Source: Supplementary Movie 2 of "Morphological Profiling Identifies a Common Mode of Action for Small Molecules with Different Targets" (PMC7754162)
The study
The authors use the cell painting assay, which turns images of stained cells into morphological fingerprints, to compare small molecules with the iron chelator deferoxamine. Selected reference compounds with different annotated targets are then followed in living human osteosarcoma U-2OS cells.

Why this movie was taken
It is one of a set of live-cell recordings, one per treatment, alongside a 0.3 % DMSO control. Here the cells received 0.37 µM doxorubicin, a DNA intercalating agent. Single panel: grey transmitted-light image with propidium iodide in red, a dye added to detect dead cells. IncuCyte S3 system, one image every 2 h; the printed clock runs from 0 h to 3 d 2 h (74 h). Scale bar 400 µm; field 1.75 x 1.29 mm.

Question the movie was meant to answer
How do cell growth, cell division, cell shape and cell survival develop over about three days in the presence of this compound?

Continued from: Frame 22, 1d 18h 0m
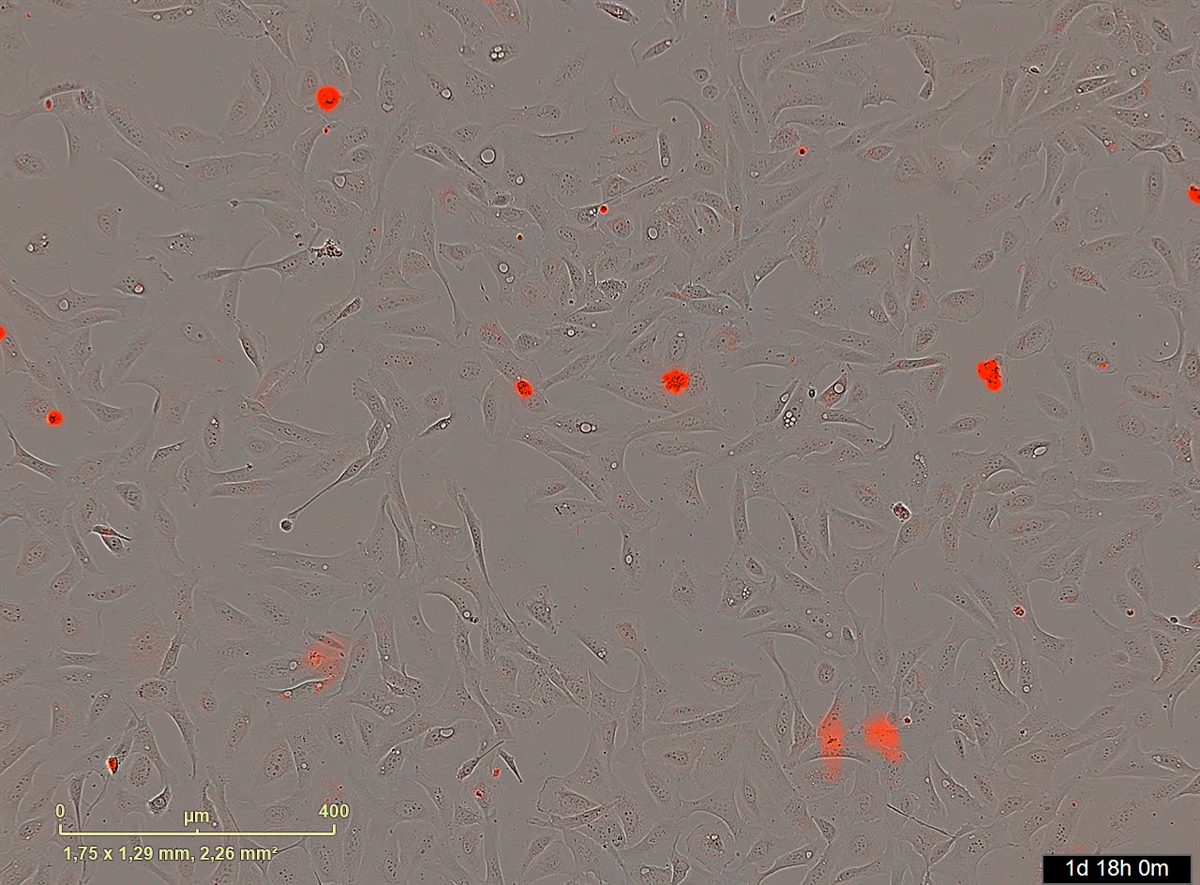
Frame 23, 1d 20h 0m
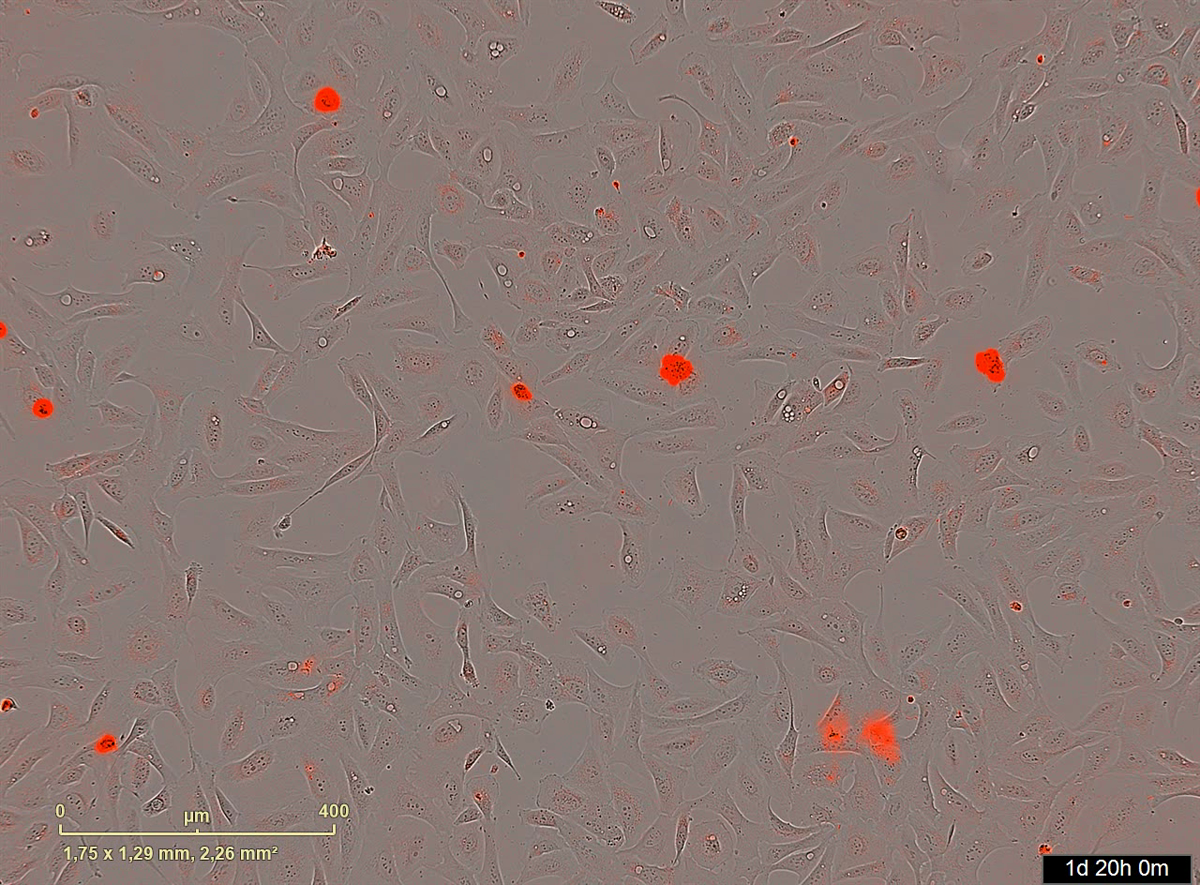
Death continues cell by cell within a still-attached, arrested population. The granular, rounded cell right of centre, first seen at 42 h, has condensed by 44 h into a smaller, smoother ball, with propidium iodide signal now clearer inside it. It lies against or on a flat cell; engulfment is possible, but simple contact would look the same. At lower left, a small, already stained cell becomes a larger, strongly positive body, so its membrane has probably failed more completely. The central corpse broadens further, as earlier ones did after leakage, while the old lower-left corpse fades further.

The small rounded cell touched by the slender cell's process is now angular, with an uneven projection at its edge and no clear propidium iodide signal. It is probably alive and trying to spread again, while the fine process still reaches it.

Flat cells keep their nucleoli and vacuole-like bodies, without obvious mitotic rounding or gain in density. Their faint signal increases across the field together, and by a similar amount in the DMSO control at the same hour, so it reflects altered background rather than simultaneous membrane failure.

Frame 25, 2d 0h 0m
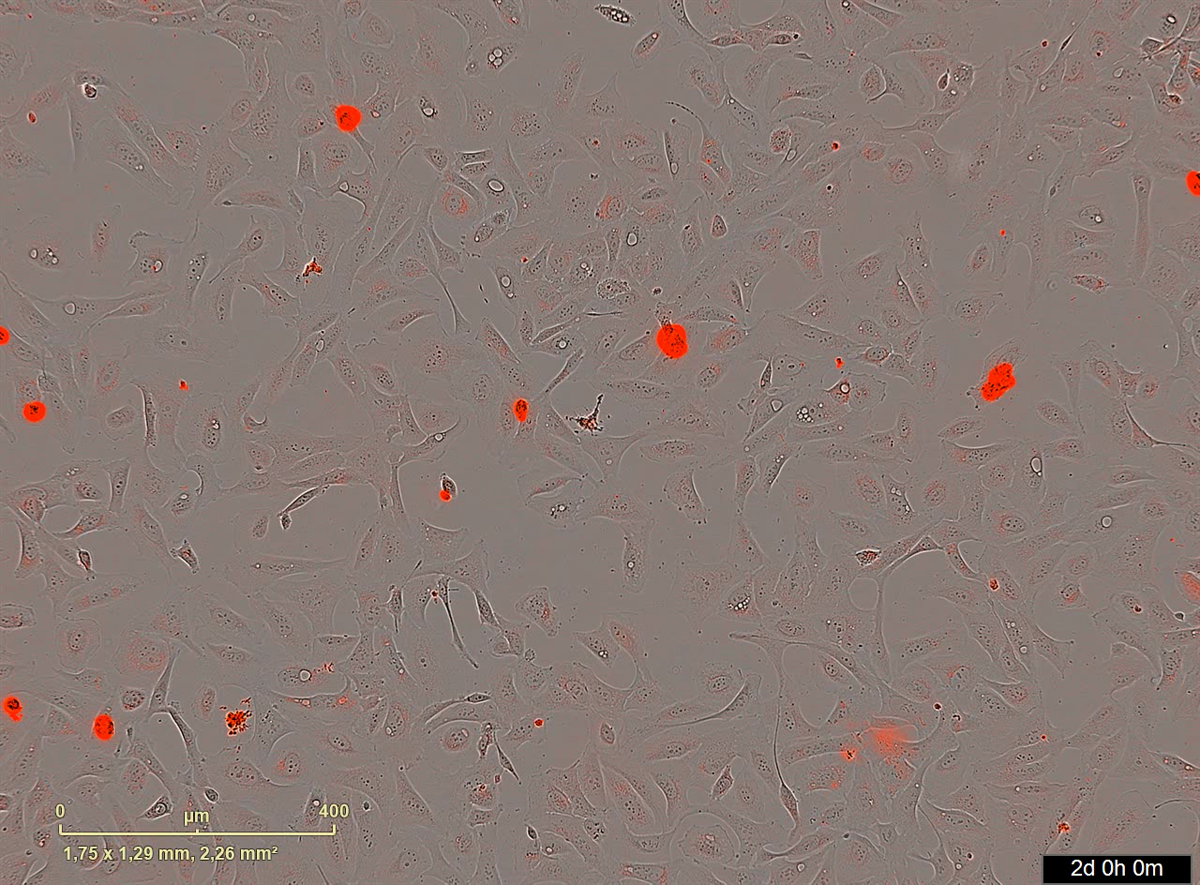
Slow attrition within the arrested population is continuing, with new deaths starting at different places. Near the centre, a spread cell that carried one large and several small vacuole-like bodies until 46 h has collapsed by 48 h into a dark, branched remnant, still largely unstained. Shrinkage precedes membrane failure again, and a vacuolated cell is shown to die. At lower left, a flat, nucleolated cell at 46 h is replaced by 48 h by a cluster of granular fragments that already bind propidium iodide. Its blebbed form fits apoptosis, with collapse and leakage both falling within one imaging step. A partly stained dark body at the left edge also becomes strongly positive.

The ball right of centre is no longer distinct by 46 h. A dark, slender, weakly stained cell lies there instead, then contracts into a granular body by 48 h. Engulfment is therefore less convincing; ball and cell may have been parts of one dying cell, or the neighbour is dying too.

The lower-right corpses fade further, while the central corpse becomes smoother. Most other cells remain attached and nucleolated, without clear mitotic rounding or gain in density.

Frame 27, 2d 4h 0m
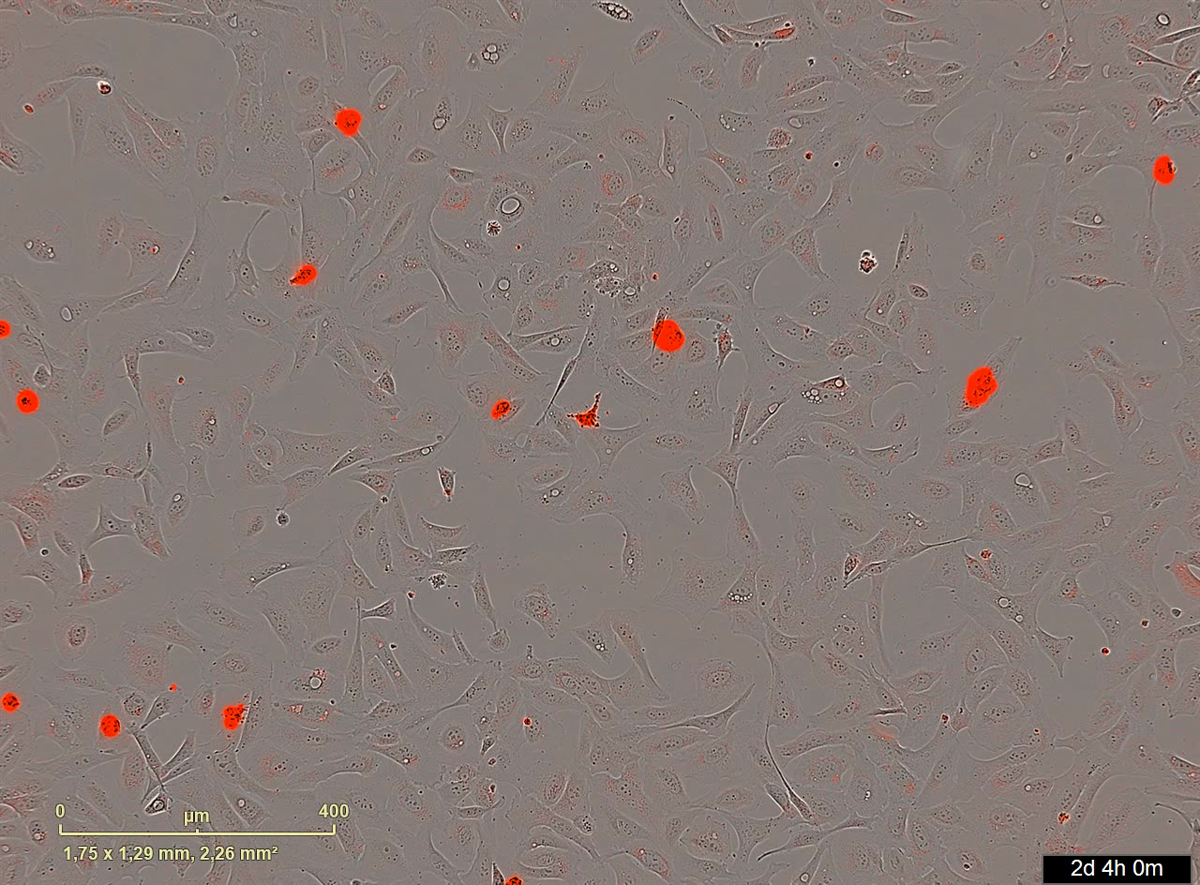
Cells that had already collapsed now lose membrane integrity while others begin to die, so the slow attrition continues. The branched remnant near the centre, largely unstained at 48 h, admits propidium iodide by 50 h and is strongly positive by 52 h. The body at upper left that collapsed by 42 h also goes from weak to strong staining by 50 h, so full leakage took about eight hours there. The lower-left granular cluster merges into a more compact, brighter mass, probably as membranes fail further and contents swell. By 52 h, granular, bleb-like bodies with little stain appear at upper right, near the centre and at lower left. At upper right a flat, nucleolated cell occupied the same place at 50 h, so this one is a fresh collapse; the others are probably early apoptotic cells too.

The slender cell right of centre elongates again at 50 h before shrinking by 52 h with only weak signal, so its contraction at 48 h was not yet final collapse. The lower-right corpse has nearly lost its signal.

Most cells remain attached, nucleolated and often vacuolated, without clear mitotic rounding or gain in density.

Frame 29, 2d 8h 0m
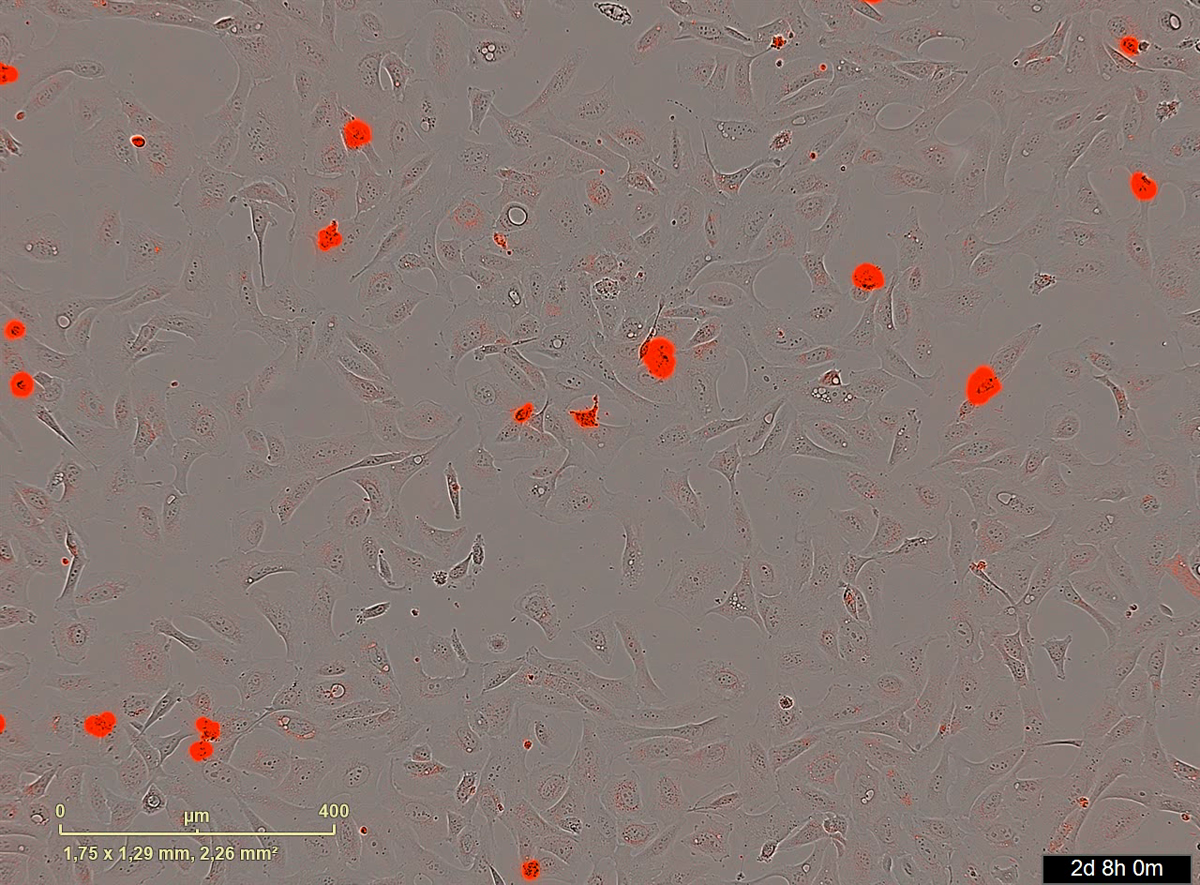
Membrane failure is catching up with the cells that began dying earlier, while the arrested majority persists. The upper-right granular body, unstained at 52 h, takes up propidium iodide by 54 h and is larger and strongly positive by 56 h. This supports the earlier reading of apoptosis followed by secondary necrosis. At the right of the top edge, a shrunken dark cell likewise becomes strongly stained, and the small rounded body at upper left gains signal. In contrast, an elongated cell near the top, already stained at 52 h, collapses to a small granular remnant by 56 h, so leakage can still come before final collapse.

The granular cells at lower left remain largely unstained, so they may be stressed or early in apoptosis. The nearby bright mass separates into two lobes, probably as the dead cell breaks up.

Most flat cells remain attached, nucleolated and often vacuolated. They keep changing shape, but open gaps persist and no clear mitotic rounding appears, which points to a durable arrest with selective, asynchronous death.

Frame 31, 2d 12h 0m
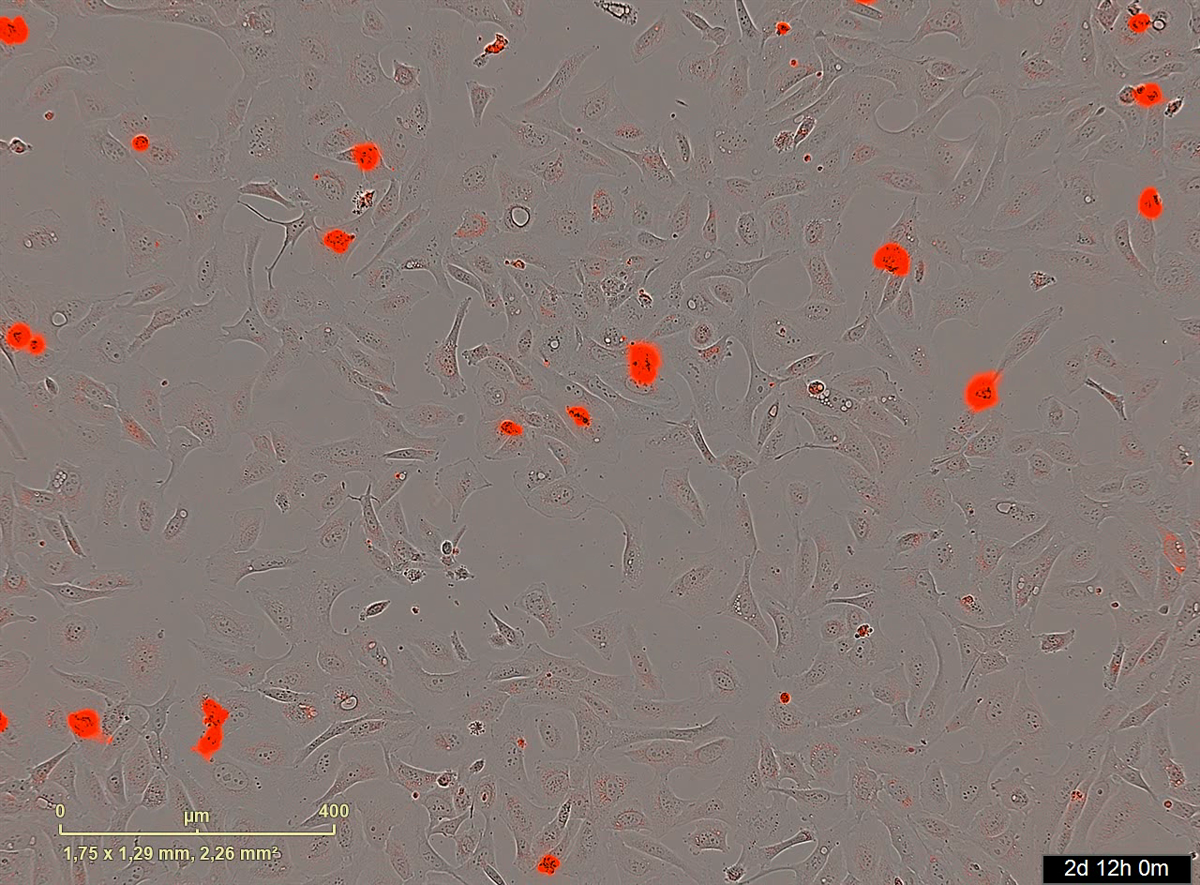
The arrested population keeps losing single cells, and both stages of death are visible. By the right edge near the top, the granular body that was unstained at 56 h strongly takes up propidium iodide by 58 h, so membrane failure again follows collapse. Near the top edge, a cell with a cluster of four large vacuole-like bodies is intact and flat at 58 h; a shrunken, partly stained remnant replaces it by 60 h. As with the vacuolated cell lost near the centre at 48 h, vacuolation can precede death, although many vacuolated cells survive. Another granular, weakly stained cell appears beside the upper-left corpses by 60 h.

In the granular group left of centre, called lower left earlier, a cell seems to re-extend at 58 h before only rounded, granular bodies remain at 60 h. Its earlier contraction was therefore probably stress, not yet committed collapse, and the new rounding may not be final either.

The stained masses at lower left join again, either by swelling or because two separate corpses now touch. The branched remnant compacts, while the central and right-hand corpses blur at their edges, probably as stained contents disperse.

Most cells stay attached and nucleolated, without clear mitotic rounding.

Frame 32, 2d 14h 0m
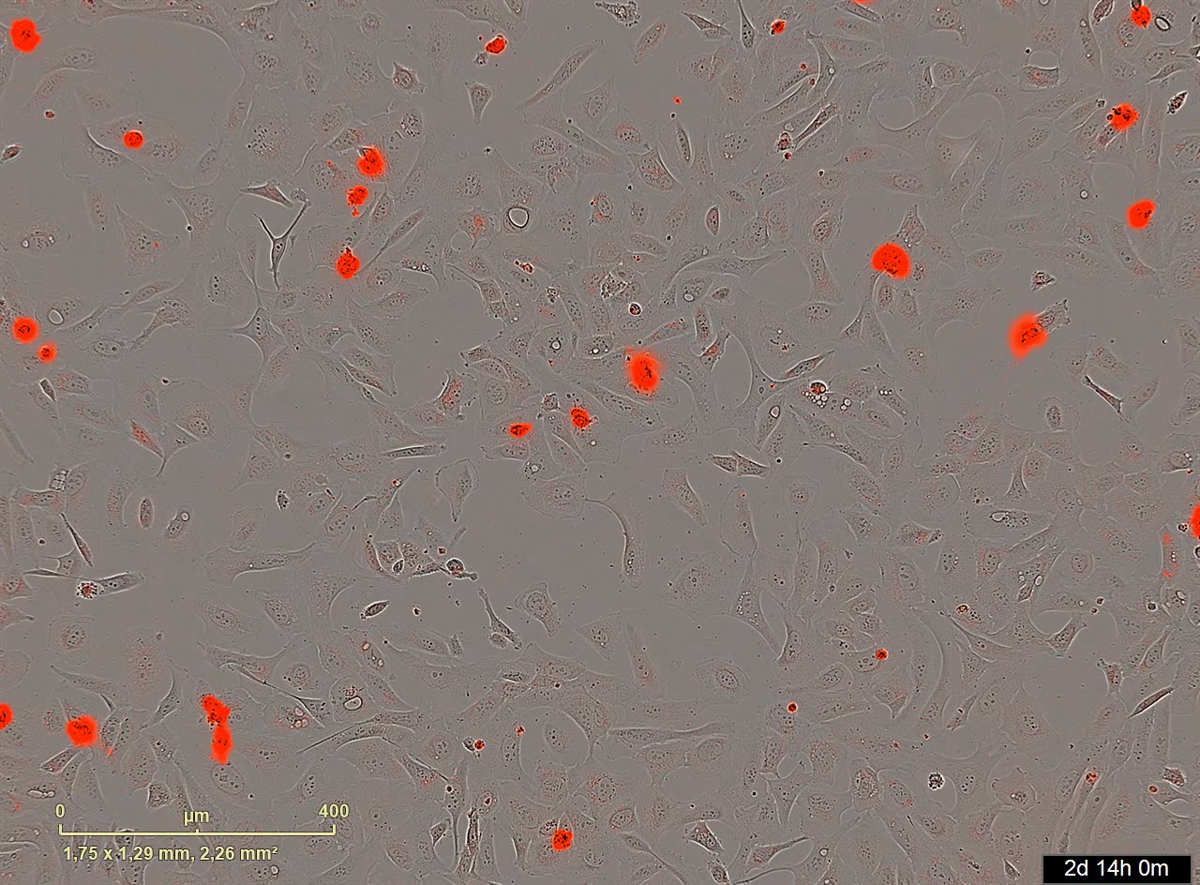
Living cells and corpses now interact mechanically within the arrested population. On the right, an elongated, attached cell shortens into a compact, ruffled one, and the propidium iodide-positive corpse at its rear shifts by roughly 100 µm while nearby corpses barely move. The living cell has probably towed it by retracting its tail, drawing some stained material out behind. This shows that arrested cells keep working adhesion and contraction, and that corpse displacement or smearing need not be dispersal, as I suggested for the right-hand corpses.

Death continues singly. The granular, weakly stained cell beside the upper-left corpses is strongly positive by 62 h, another membrane failure following collapse. New granular bodies with little stain appear at left and lower right, each where a flat cell lay at 60 h, so both are probably fresh apoptotic collapses. A strongly positive body at the right edge may have moved into view.

Most flat cells remain attached, nucleolated and vacuolated, without clear mitotic rounding.

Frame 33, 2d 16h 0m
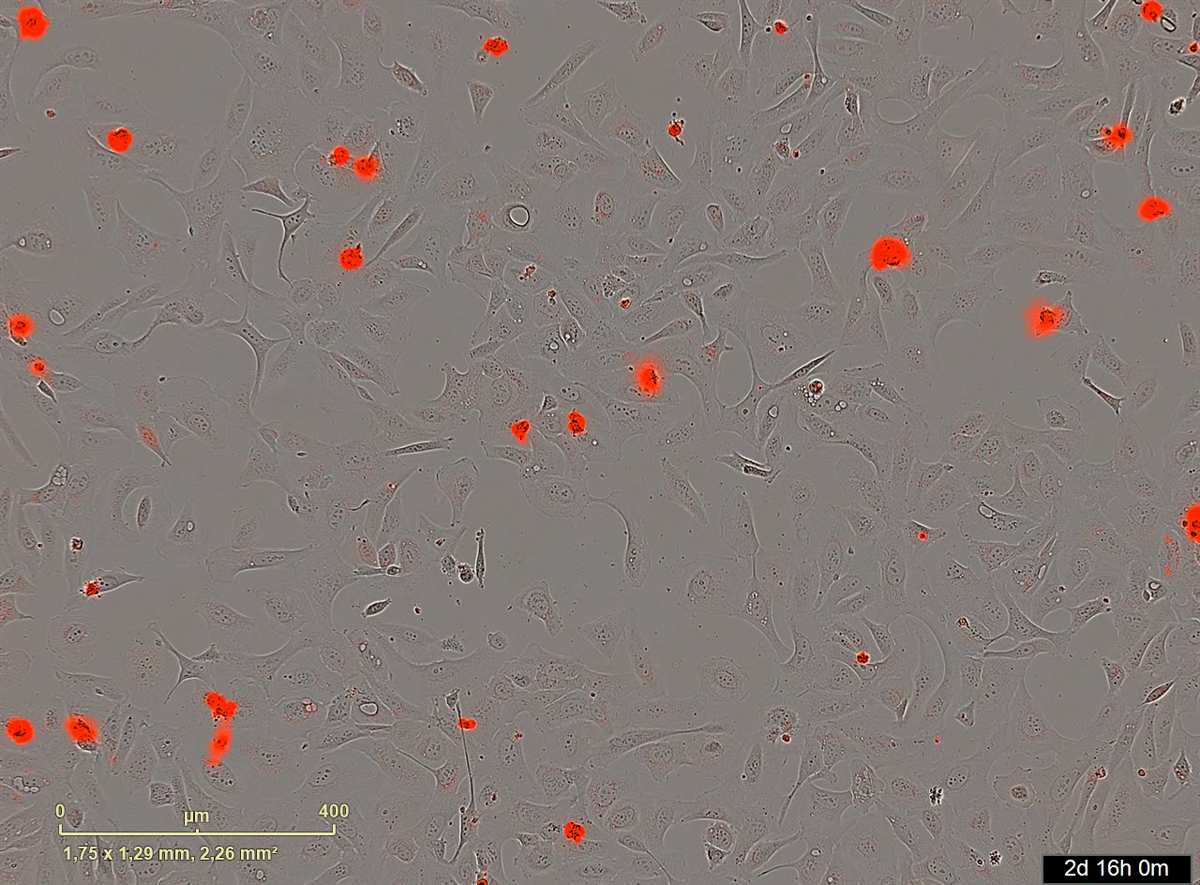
Arrested cells keep adhering and pulling while the slow deaths continue. On the right, the compact cell that towed a corpse spreads again into a pointed, triangular shape. The propidium iodide-positive corpse now overlaps it and has shifted slightly further the same way, while its trailing smear has shortened. This supports mechanical coupling; partial uptake of the corpse is possible, but overlap cannot show it. Just above, a shrunken, granular cell elongates again without clear staining, so such shrinkage can be reversible and is not sufficient evidence of commitment to death.

At left, the granular body that was unstained at 62 h now takes up propidium iodide, again collapse before membrane failure and probably apoptotic. The one at lower right remains largely unstained. Near the top centre, a slender cell present in the same place at 62 h is now a fragmented, stained body, so collapse and leakage both fall within two hours. The central corpse grows paler, probably losing or dispersing nucleic acids.

Most cells remain attached and nucleolated, with open gaps and no clear mitotic rounding.

